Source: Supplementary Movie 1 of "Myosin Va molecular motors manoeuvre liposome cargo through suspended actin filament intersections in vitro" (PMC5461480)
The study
The authors rebuild myosin Va cargo transport in vitro, without cells. Fluid lipid vesicles (about 350 nm across, about 10 myosin Va motors each) move along purified chicken skeletal actin filaments strung between 3 µm silica beads, so that filaments cross at different heights above the glass. They combine 3D tracking, laser trapping and a computer model.

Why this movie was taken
It is an example of one motor-cargo complex at a suspended 3D actin intersection, with 1 mM ATP. Yellow is the fluorescent, lipid-dye-labelled liposome, shown as coarse camera pixels. The other colours are Alexa 647-phalloidin-labelled actin, a STORM super-resolution reconstruction built from about 20,000 images and coloured by Z-position (colour key not in the frames). The liposome movie is overlaid on this reconstruction, so the actin is a still picture. Single panel, viewed from above. Liposome exposure 100 ms; playback is 3X real time; no clock is printed. Scale bar 500 nm.

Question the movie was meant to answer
What does the motor-driven liposome do, and which path does it take, when it meets an intersection of two suspended actin filaments?

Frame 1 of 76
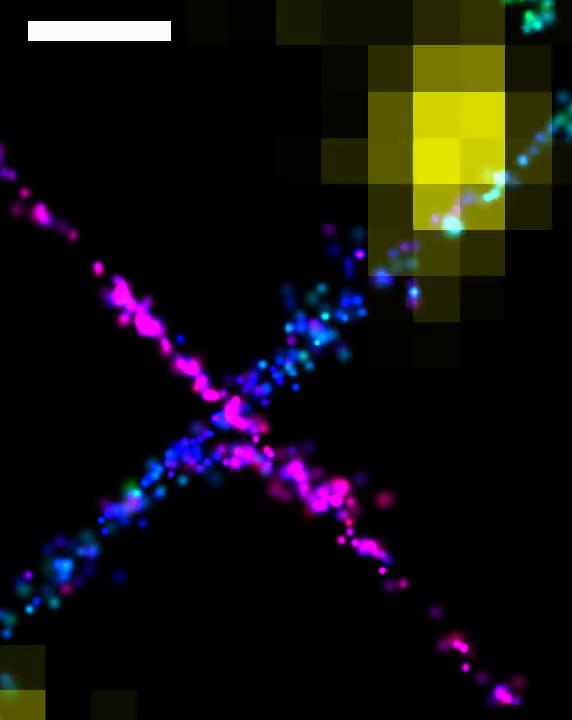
Myosin Va is a two-headed motor that walks hand over hand toward the barbed end of actin, taking steps of about 36 nm, each powered by ATP. Here about ten of these motors sit in the fluid membrane of a 350 nm vesicle. They can probably diffuse in the lipid and gather where actin is within reach, so only some are likely to be engaged at once. The experiment asks what this team does when a second filament comes within reach: whether the vesicle goes straight, turns, or stalls while motors pull on both tracks.

The two suspended actin filaments cross nearly at right angles, and their different Z-coding puts them at different heights, though without the key I can't say which is upper. That gap matters, because it sets whether motors on the vesicle can touch both.

The liposome now lies along one arm of one filament, about 1.2 µm from the crossing, too far for its motors to reach the other track. Its centre sits roughly 200 nm to one side of the actin, as expected if motors tether it by its surface, although overlay misalignment could contribute. One frame cannot show whether it is walking; travel toward the crossing would reveal this filament's polarity. A second, partly cropped lipid signal lies near the filament's far end.

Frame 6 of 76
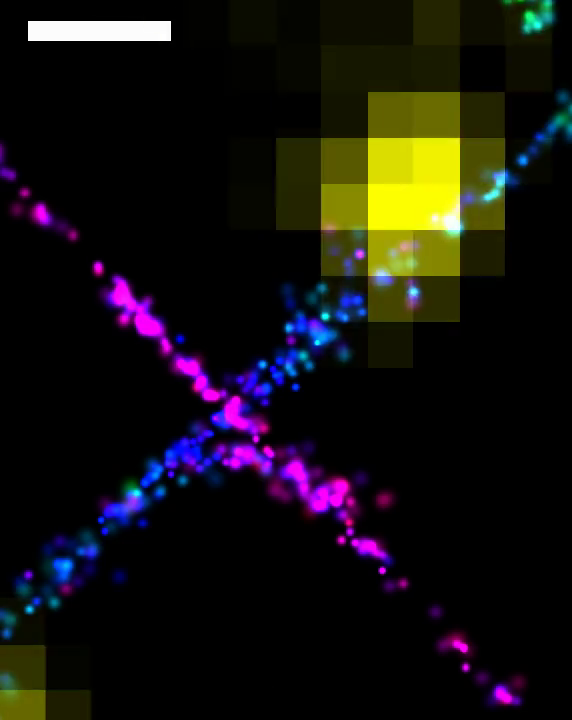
The liposome is walking toward the intersection: its centre advances roughly 240 nm along the filament, parallel to the actin, and is now about 1 µm from the crossing. Because myosin Va walks toward the barbed end, this filament's barbed end should lie beyond the crossing, so the motors are carrying the cargo into the junction.

If the 100 ms exposures ran back to back, the advance took about 0.5 s, or nearly 500 nm/s, similar to myosin Va speeds at saturating ATP. That would correspond to six or seven 36 nm steps, though coarse pixels hide individual steps. Such progress along the track fits processive transport better than random drift, and suggests that the engaged motors are not strongly hindering each other.

The liposome stays on the same side of the actin, consistent with tethering by its surface, though overlay misalignment remains possible. The second lipid signal shows no clear travel. The other filament is still out of reach, so no choice of path has begun.

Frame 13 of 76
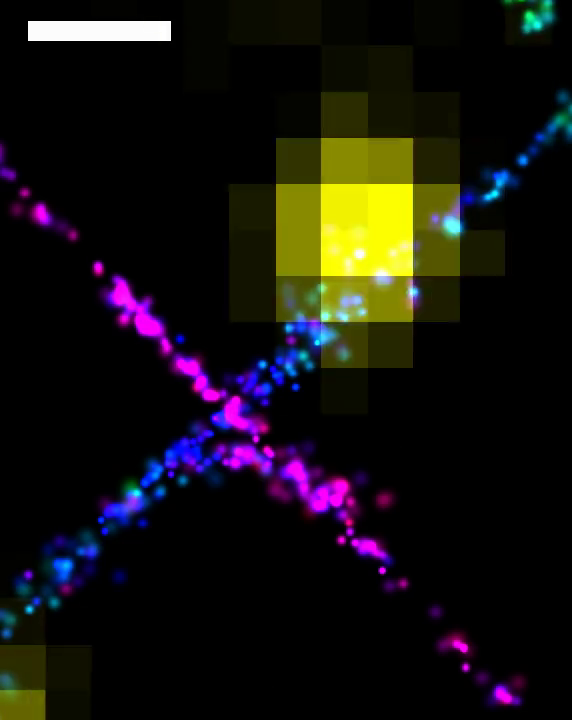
The motors keep carrying the liposome toward the intersection, but less steadily than before, and the vesicle makes its first clear swing sideways. Its centre advances another 200 nm or so along the same filament, to about 0.8 µm from the crossing. It moved only about 50 nm in the first three frames, then made most of the advance in the last four. If the exposures ran back to back, the interval averages roughly 300 nm/s, with a later stretch of about 400 nm/s, close to the earlier pace.

The slow phase is only a few frames long and coarsely sampled, so it is tentative. It could be one lagging motor briefly holding back the others, or a temporary drop in the number stepping. Pull from the second filament cannot explain it, because that track is still far beyond the motors' reach.

Partway through, the vesicle moves about 70 nm closer to its track, then swings back out to nearly its old offset of about 170 nm. The tether is therefore not rigid: the vesicle probably pivots about whichever motors are engaged, or the filament sways. The liposome has not detached or reversed, which supports barbed-end-directed transport. The actin ahead is more scattered, perhaps because a slack filament fluctuated during the STORM recording.

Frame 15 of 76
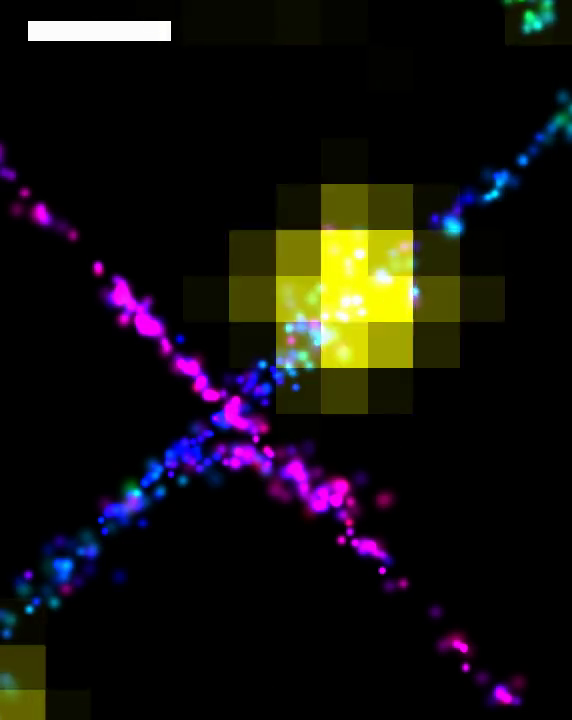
The motor team carries the liposome closer to the intersection while the vesicle swings sideways around or across its track. Its centre moves about 220 nm in two frames, obliquely to the filament: roughly 150 nm is progress along the actin, and a similar distance closes the side offset, so the vesicle now sits almost over the filament. If exposures ran back to back, the total speed is near 1 µm/s, too fast for stepping alone at the earlier pace.

The sideways part is probably the tethered vesicle rolling or pivoting as different motors engage, which a suspended filament allows because no glass blocks its circumference. A slack filament bending could do the same, and the still actin image cannot separate these. The vanished offset weakens a fixed overlay misalignment as its main explanation.

The centre is about 0.6 µm from the crossing, still beyond reach of the second filament, so the shift is not a path choice.

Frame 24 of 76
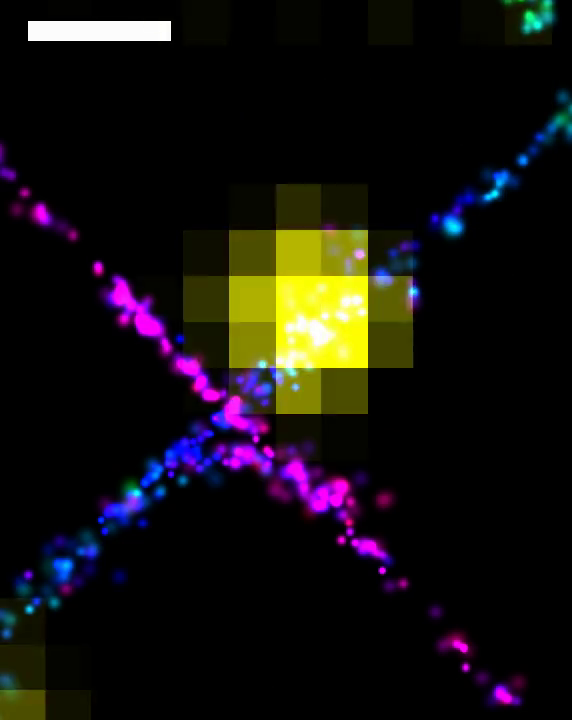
The motors carry the liposome toward the junction more slowly, while the vesicle swings off its track and part of the way back. Net progress along the filament is roughly 170 nm, leaving the centre about 430 nm from the crossing. If exposures ran back to back, that is near 190 nm/s, under half the early pace.

First the vesicle shifts sideways by about 100 nm, back to its original side of the actin. It then hovers for a few frames before edging forward and closing much of that offset. The earlier sideways shift was therefore not a settled new position. A surface-tethered vesicle pivoting on few motors, or a slack filament swaying, could produce this.

The slowing might reflect engaged motors stepping out of phase and resisting one another, or motion in depth, which this view cannot show. With the vesicle's leading surface still about 250 nm short of the second filament, a tug-of-war between tracks remains unlikely.

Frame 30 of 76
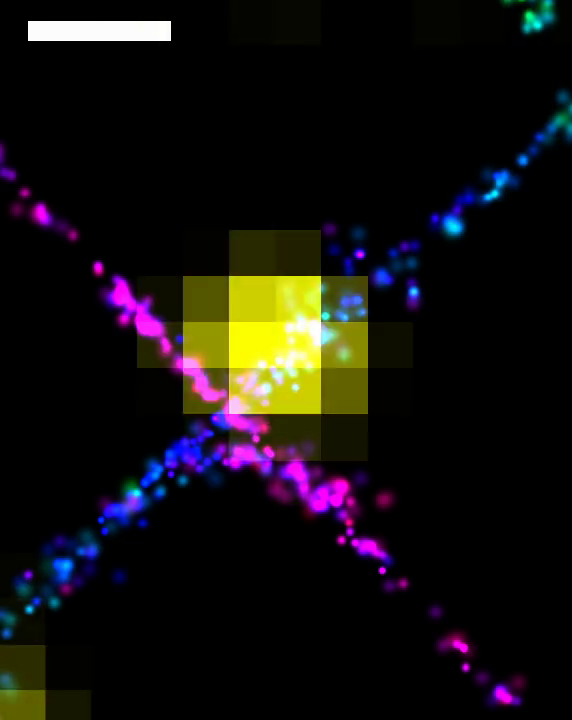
The motors bring the vesicle to the edge of the junction, where a second track may be coming within reach. Its centre advances about 170 nm along the original filament and is now roughly 260 nm from the crossing. If exposures ran back to back, that is about 280 nm/s, partly recovering from the previous slow stretch.

The vesicle first shifts slightly toward and over its track, then moves forward while returning to its original side. Such rocking again fits a pivoting tether or a swaying filament.

Seen from above, the vesicle's leading surface is probably within 100 nm of the second filament, about the length of a myosin Va molecule. The lipid glow touching that actin is not proof of contact, because optical blur widens the vesicle and the height gap is unknown. With no stall or turn visible yet, the original track still appears to direct transport; if a motor has caught the second filament, it is not visibly redirecting the cargo.

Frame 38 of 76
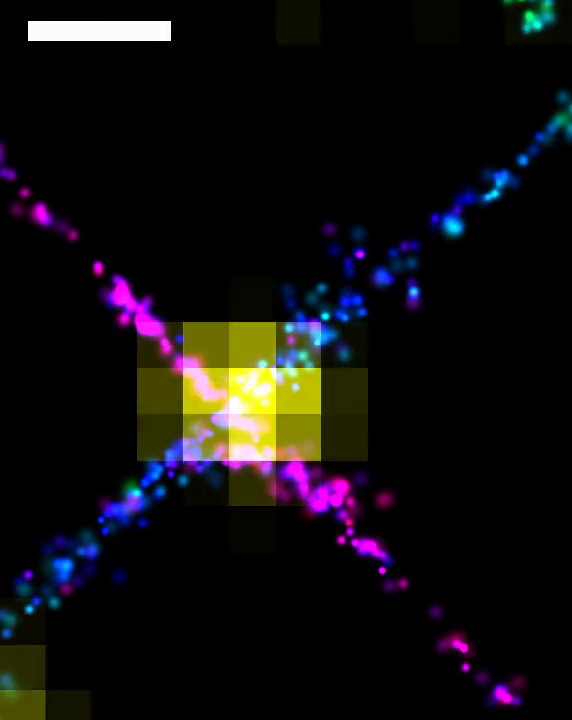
The motors carry the vesicle into the intersection, where a second set could bind the crossing actin. Its centre advances roughly 195 nm along the original filament and now lies about 80 nm from the crossing. If exposures ran back to back, that is about 240 nm/s, but progress drops to about 15 nm per frame over the last two, just as the second track comes within reach. The vesicle also ends up almost over its own track, repeating the earlier side-to-side swing.

Seen from above, more than half the vesicle's leading radius, about 175 nm, now overlaps the second filament. That filament probably passes above or below the vesicle's middle, or is being pushed aside. Free motors on the fluid membrane could then reach it, and a tug-of-war becomes possible, but the cargo has neither turned nor stopped.

The vesicle is probably changing height as it arrives. Its image was drawn out along one axis at the start, was round by mid-approach and is now slightly wider along the other. 3D STORM microscopes often use a cylindrical lens that codes height in this way (PMC6127109), though whether one was in place for the liposome is not stated, and vesicle deformation is possible. The travelled filament's own Z-coding also shifts toward that of the second filament near the junction, so the two tracks probably come closer in height there. The lipid signal dims too, which movement in depth or bleaching could cause.

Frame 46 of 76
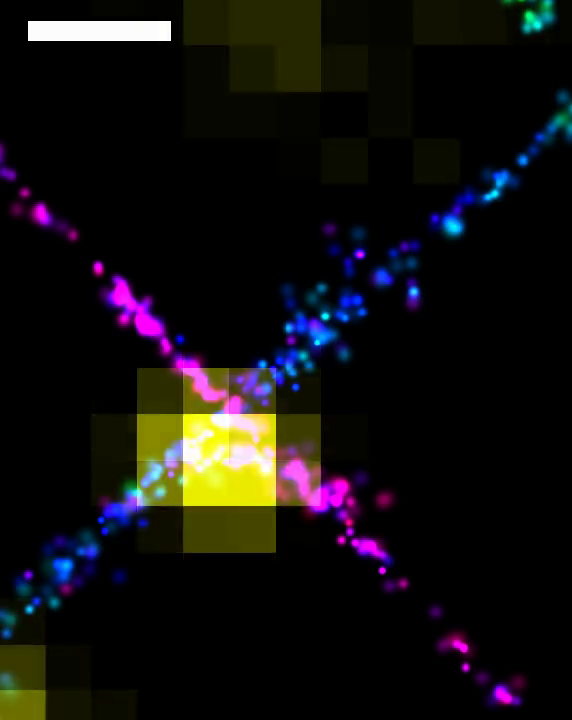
The motors take the vesicle through the crossing point slowly at first, then faster, but have not yet shown which track they will leave on. The centre creeps about 60 nm in four frames to within some 20 nm of the crossing, with almost no progress in the last of these, then covers about 160 nm in the next four. If exposures ran back to back, the pace falls to about 150 nm/s at the crossing and rises to nearly 400 nm/s beyond it. Motors on the second filament briefly resisting and then letting go could produce this, and so could the second filament acting as an obstacle. The same team slowed almost as much before the junction, however, so the slowdown does not prove contact. Any tug-of-war was short.

The vesicle now heads into the corner between the original filament's far arm and one arm of the second, about 85 nm to the side. This is a possible first sign of a turn. It differs from the earlier swings, which stayed on or returned to one side of the track: the vesicle has now crossed to the other side. It may be rolling around its filament, or be drawn over by motors on the second track. Only the arm it next follows will distinguish going straight from turning.

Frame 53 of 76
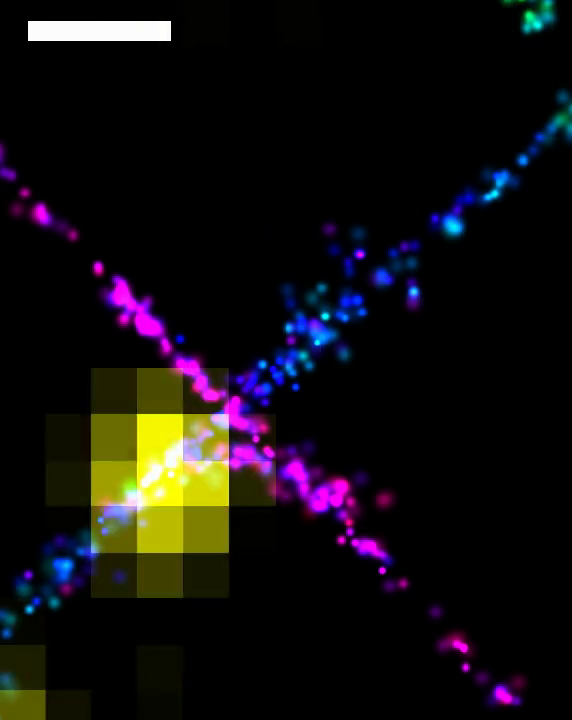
The motors are now carrying the vesicle straight through the intersection: it leaves along the far arm of the filament it arrived on. Its centre advances about 185 nm along that arm to roughly 330 nm past the crossing. It moves back over its track in a single-frame jump of nearly 90 nm, and stays within a few tens of nanometres of the actin. The oblique heading in the last note was therefore probably a pivot or a brief sideways pull, not a committed turn.

The motors bound to the original filament have so far kept control. Any that caught the second filament were probably too few, or detached too soon, to redirect the cargo. A height gap that kept that track out of reach would give the same result.

The vesicle probably also changed height. At the first frame of this interval its image switches from wide along one axis to long along the other, when its rear surface was just leaving the second filament. If the image shape codes height, the vesicle moved up or down abruptly there, as it might on slipping past the other actin or losing a motor's hold on it. Deformation of the vesicle is an alternative.

Progress is uneven: the vesicle creeps, covers about 120 nm in three frames, then slows again. With its rear surface perhaps 150 nm past the crossing, a trailing motor could still be holding the second filament, but so short a pause could equally be an ordinary lull in stepping.

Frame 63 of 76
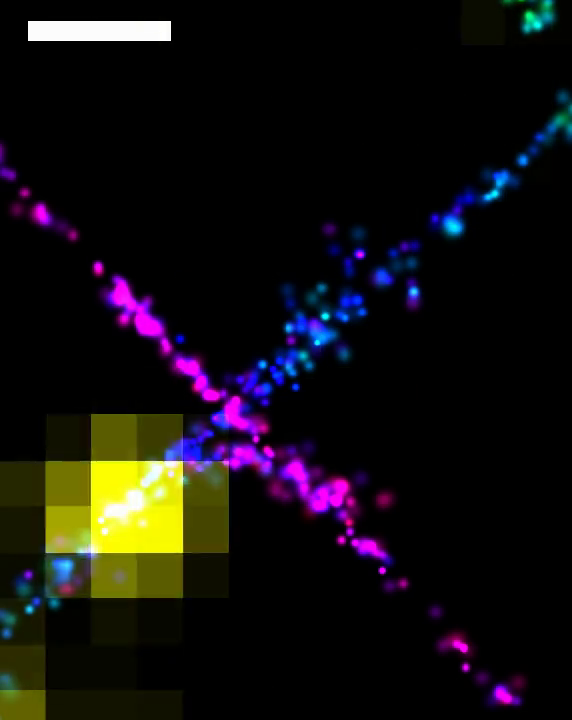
The motors have now taken the vesicle clear of the intersection, so the path is settled: straight on along the original filament. The vesicle's centre advances about 180 nm, to roughly 500 nm past the crossing. Its rear surface, some 330 nm past, is too far for a myosin Va to span, unless the second filament bends along with it.

The vesicle first stays in place, then swings about 80 nm to the side opposite the one it kept during its approach, and within two frames returns over its track while moving forward. A trailing motor letting go of the second filament could release a held vesicle like this, but earlier swings before the junction looked similar, so pivoting or filament sway is just as possible. Another lull of about three frames follows once the vesicle is farther out, which shows that such pauses do not need a hold from the second track. If exposures ran back to back, the pace is only about 180 nm/s, so leaving the junction has not restored the early speed.

The lipid signal, which dimmed at the crossing, has partly recovered. Bleaching cannot reverse, so the dimming was more likely a change in depth. The image has also returned to being slightly wide, so the vesicle's height is probably still changing along this arm.

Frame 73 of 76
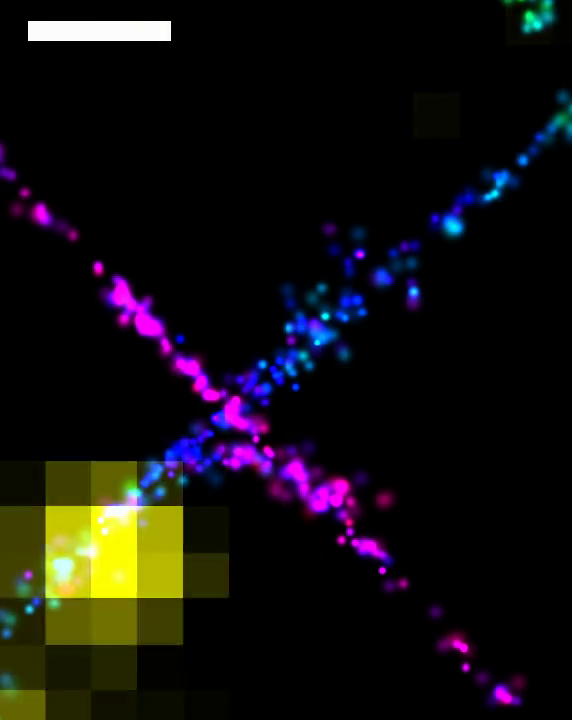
The motors keep carrying the vesicle away along the original filament, confirming that it went straight through the intersection. Its centre advances roughly 160 nm, to about 640 nm past the crossing, and drifts about 80 nm to one side of the actin. It advances mainly in the first seven frames, with one brief wobble backward no larger than the sideways swings, then hardly moves in the last three.

If exposures ran back to back, the pace is again only about 160 nm/s. The rear surface is now over 450 nm beyond the second filament, so pull from that track is an unlikely cause. Engaged motors stepping out of phase are one possibility. The filament's Z-coding also changes along this arm, so some travel may be in depth and hidden from above, though slope alone probably cannot explain so large a slowdown. The other lipid signal ahead still appears too distant to block it.

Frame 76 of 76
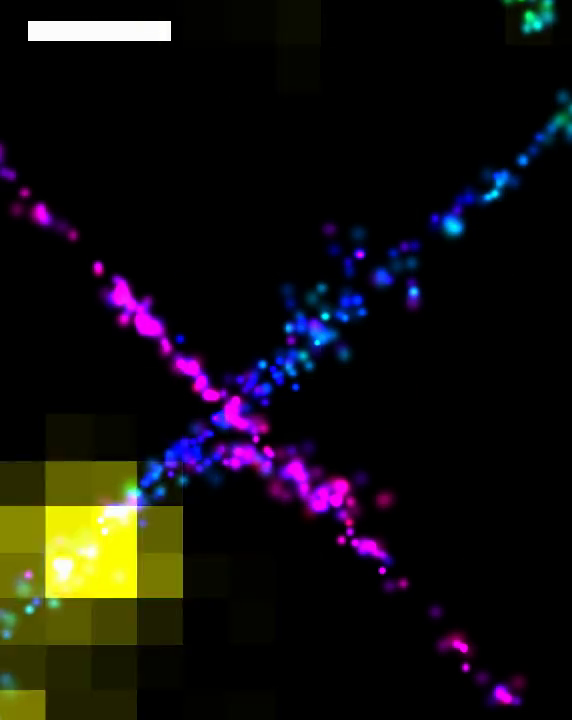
The motor team is still carrying the vesicle along the original filament, and the lull from the last note continues almost to the end. The vesicle's centre moves only about 10 nm along the actin over the first two frames. It then shifts about 50 nm in the last: roughly 30 nm forward, with most of the side offset closing at the same time. Thirty nanometres is close to one 36 nm myosin Va step, but the coarse image cannot show whether it was a single step, and one frame cannot separate renewed stepping from another of the vesicle's swings. The vesicle stays with its track through the lull, which fits an ordinary pause within one team rather than a detachment.

Over the whole movie the motors move the cargo about 1.9 µm, from 1.2 µm before the crossing to nearly 0.7 µm past it. If exposures ran back to back, that averages about 250 nm/s, about half the roughly 500 nm/s of an unloaded single myosin V (PMC7211485). The vesicle went straight, with no turn or detachment, and with a brief slowing at the crossing rather than a lasting stall. Whether its motors ever bound the second filament remains unknown, and one run cannot show how often vesicles go straight.

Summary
About ten myosin Va motors share a fluid vesicle, and those that engage actin walk toward its barbed end, powered by ATP. The vesicle's steady direction implies that this filament's barbed end lies beyond the crossing. Times assume back-to-back 100 ms exposures, giving about 7.5 s in total. The motors began about 1.2 µm from the crossing and advanced at roughly 440 nm/s until about 1.4 s (frame 15), then slowed to about 220 nm/s until 3.7 s (frame 38). They crept through the crossing at about 150 nm/s (frames 38 to 42), then sped up to about 360 nm/s until frame 51. The vesicle briefly headed between the two tracks (frame 46, 4.5 s), then returned to its original filament. It ended nearly 0.7 µm beyond the crossing after a slower stretch of about 160 nm/s (frames 53 to 76). Repeated swings of about 100 nm suggest surface tethering, with pivoting or filament sway. No detachment or sustained reversal is visible.

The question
The liposome goes straight, staying on the filament it arrived on, without turning or ending its run, and with a brief slowing rather than a lasting stall at the crossing. Frame 38 shows it entering the junction, frame 53 on the far arm, and frames 63 to 76 clear of the second filament. The movie answers the path question clearly for this one liposome, but the mechanism only partly. The slow passage and the oblique heading at frame 46 may be a brief pull from the second track, but similar slowing and swings occurred beforehand. The study's model movie of a straight-going cargo does show motors on both filaments while it lingers at the crossing, but a simulation cannot show that it happened here. Absolute height is not readable, so whether the motors touched the second filament, or the vesicle passed over or under it, remains unknown. One run cannot give the odds of going straight.

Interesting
First, the vesicle probably changes height as it crosses. Its image goes from long along one axis to wide along the other during the approach, then flips back within one frame (46 to 47) as its rear leaves the second filament. The lipid signal dims by about a quarter at the crossing and partly recovers, which bleaching cannot do. The shape change is fairly sure. Reading it as height is probable, because 3D STORM optics often code height in image shape (PMC6127109), but vesicle deformation is possible. The calibrated 3D track would settle it.

Second, the vesicle changes sides. It stays on one side of its track for the whole approach, then lies over it or on the other side from frame 38 on. It may roll around the suspended filament, which could help motors find other tracks. A slight tilt in the overlay or filament sway could contribute. Imaging actin and an off-centre mark on the vesicle simultaneously would test this.

Third, the vesicle slows before its motors can reach the second filament (frames 15 to 24) and again well past it (frames 53 to 76). Engaged motors may hinder one another, a slack filament may yield, or travel in depth may hide some speed. The slowing is fairly sure, its cause is not. Varying motor number and filament tension would separate these.

